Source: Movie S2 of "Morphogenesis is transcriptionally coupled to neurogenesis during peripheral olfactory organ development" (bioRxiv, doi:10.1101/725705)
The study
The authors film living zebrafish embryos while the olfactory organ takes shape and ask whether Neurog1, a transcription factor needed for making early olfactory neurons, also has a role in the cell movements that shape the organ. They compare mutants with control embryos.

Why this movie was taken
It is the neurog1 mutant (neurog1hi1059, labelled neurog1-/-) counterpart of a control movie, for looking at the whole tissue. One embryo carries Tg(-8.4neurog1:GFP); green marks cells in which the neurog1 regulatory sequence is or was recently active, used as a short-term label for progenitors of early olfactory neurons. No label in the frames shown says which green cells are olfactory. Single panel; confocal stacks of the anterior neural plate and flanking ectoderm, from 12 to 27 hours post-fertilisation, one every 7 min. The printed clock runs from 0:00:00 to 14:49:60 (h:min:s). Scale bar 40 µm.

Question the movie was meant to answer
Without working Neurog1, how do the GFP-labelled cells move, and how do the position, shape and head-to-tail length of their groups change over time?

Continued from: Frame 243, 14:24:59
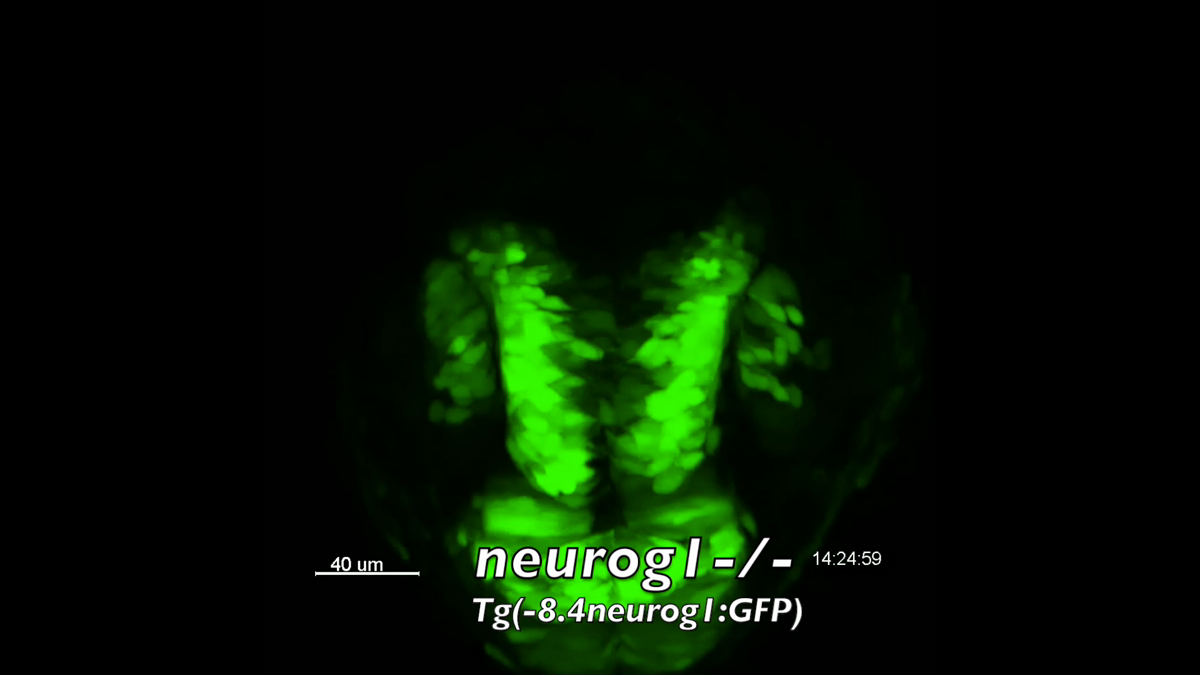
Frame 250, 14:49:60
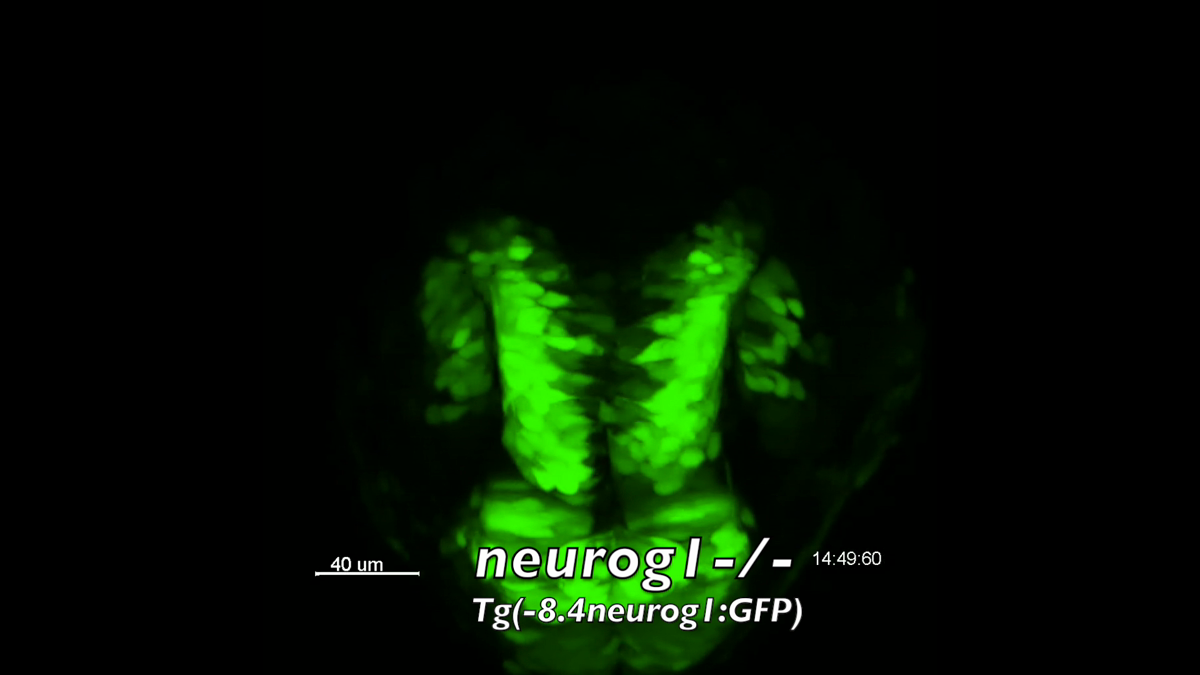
The convergence has ended and the tissue is holding its shape: over these 25 minutes the two putative olfactory groups keep their head-to-tail lengths, about 64 and 54 µm. Both slip forward slightly, by about 2 µm for the shorter group and 1 µm for the longer, with the slanted cells still stacked, so this is shared growth or drift, not further gathering. Across the movie, cells without working Neurog1 shortened the longer band from over 100 µm, mostly between about 6 and 11 hours on the clock. Neurog1 is therefore not essential for the eventual assembly of these groups, if they are olfactory. Beside the control film, assembly here is late and leaves smaller, sparser groups. No labelled axon-like processes arch ahead of the brain, whereas the control has them from about 11:40. That fits a loss of early olfactory neurons, although weak GFP could hide fine axons.

The forebrain wall stays active. A blunt cell on one side sharpens into a point aimed at the midline, as an apically attached neuroepithelial cell would. A lobed bright clump near that column's front end resolves into two rounded cells, probably separating neighbours; no division is seen.

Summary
Olfactory progenitors normally begin as bands flanking the anterior neural plate and converge head-to-tail into two placodes. Neurog1 helps turn some into early neurons. In this mutant the transgene still labels cells, although olfactory identity is inferred from position and later shape.

At 0:00 labelled cells are scattered. The whole labelled tissue then flows forward by roughly 35-60 µm, mostly before 2:00, and some cells break into fragments and probably die. By 3:48 both flanks carry loose strings. Until about 5:43 the longer band still exceeds 100 µm. Its anterior file then moves back, shortening it to about 86 µm by 7:37, 65-70 µm by 9:31 and 50 µm by 11:01 between cell centres. A few labelled cells divide between about 6:12 and 7:27. From about 12:30 both groups are compact and shorten little more, ending at about 64 and 54 µm from edge to edge.

From about 4:28 a second, inner population switches on the transgene. It grows into two thick columns of tapered cells pointing at the midline, probably the forebrain wall. These cells dominate the GFP signal by the end and are not evidence of olfactory convergence.

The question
Largely answered for this embryo. Without Neurog1, the putative olfactory cells still move along the head-to-tail axis, the anterior file moving back toward a nearly stationary rear. Loose, elongated strings (3:48) become shorter, broader groups (9:31) and then compact placode-like groups beside the forebrain, slightly farther from the midline (12:30, 14:49). Visible shortening falls mainly between about 6 and 11 hours on the clock, roughly 18-23 hours post-fertilisation; normal placodes coalesce between about 15 and 21 hours (PMC5561127). Neurog1 is therefore not strictly required for eventual assembly.

The control film shows what differs. Its flanks carry faint lines from 0:00 and dense bands by 3:48, and its front edge settles about an hour before the mutant's. Once the anterior cells are moving back, they travel at similar speeds, about 7-8 µm per hour here and 6.5-8 in the control. The lag therefore seems to arise early rather than from slow late movement. The final groups are smaller and sparser than the control's 80-90 µm. Three limits remain. Forebrain GFP also appears about two hours later in the mutant, so a general difference in stage or expression could explain part of the lag. Early GFP is dim, and each condition is one embryo.

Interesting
The transgene turns on strongly in the forebrain without working Neurog1, so its activation does not need Neurog1 protein. It does so later than in the control and looks dimmer, while both mutant olfactory groups fade after about 11:01. Neurog1 might help start or sustain its own expression, but that is a guess because display settings and stage may differ. Comparing transgene and native neurog1 transcripts in stage-matched mutants and siblings would test it.

From about 11:40 the control sends thin, axon-like processes in an arc ahead of the brain, and none is visible in the mutant. Missing early olfactory neurons would explain this, with moderate confidence because weak GFP could hide thin axons. A neuronal or axonal antibody stain would settle it.

Small round bodies appear around both flanks and later vanish, especially between about 0:14 and 5:43. Death is likely, but a link to the mutation is uncertain: cells at the rear of one control group also fragment at about 5:50-7:00. In normal embryos few olfactory cells die, and blocking apoptosis leaves placode shape unchanged (PMC5561127). A live caspase reporter with a macrophage marker, in mutants and siblings, would test for excess death.

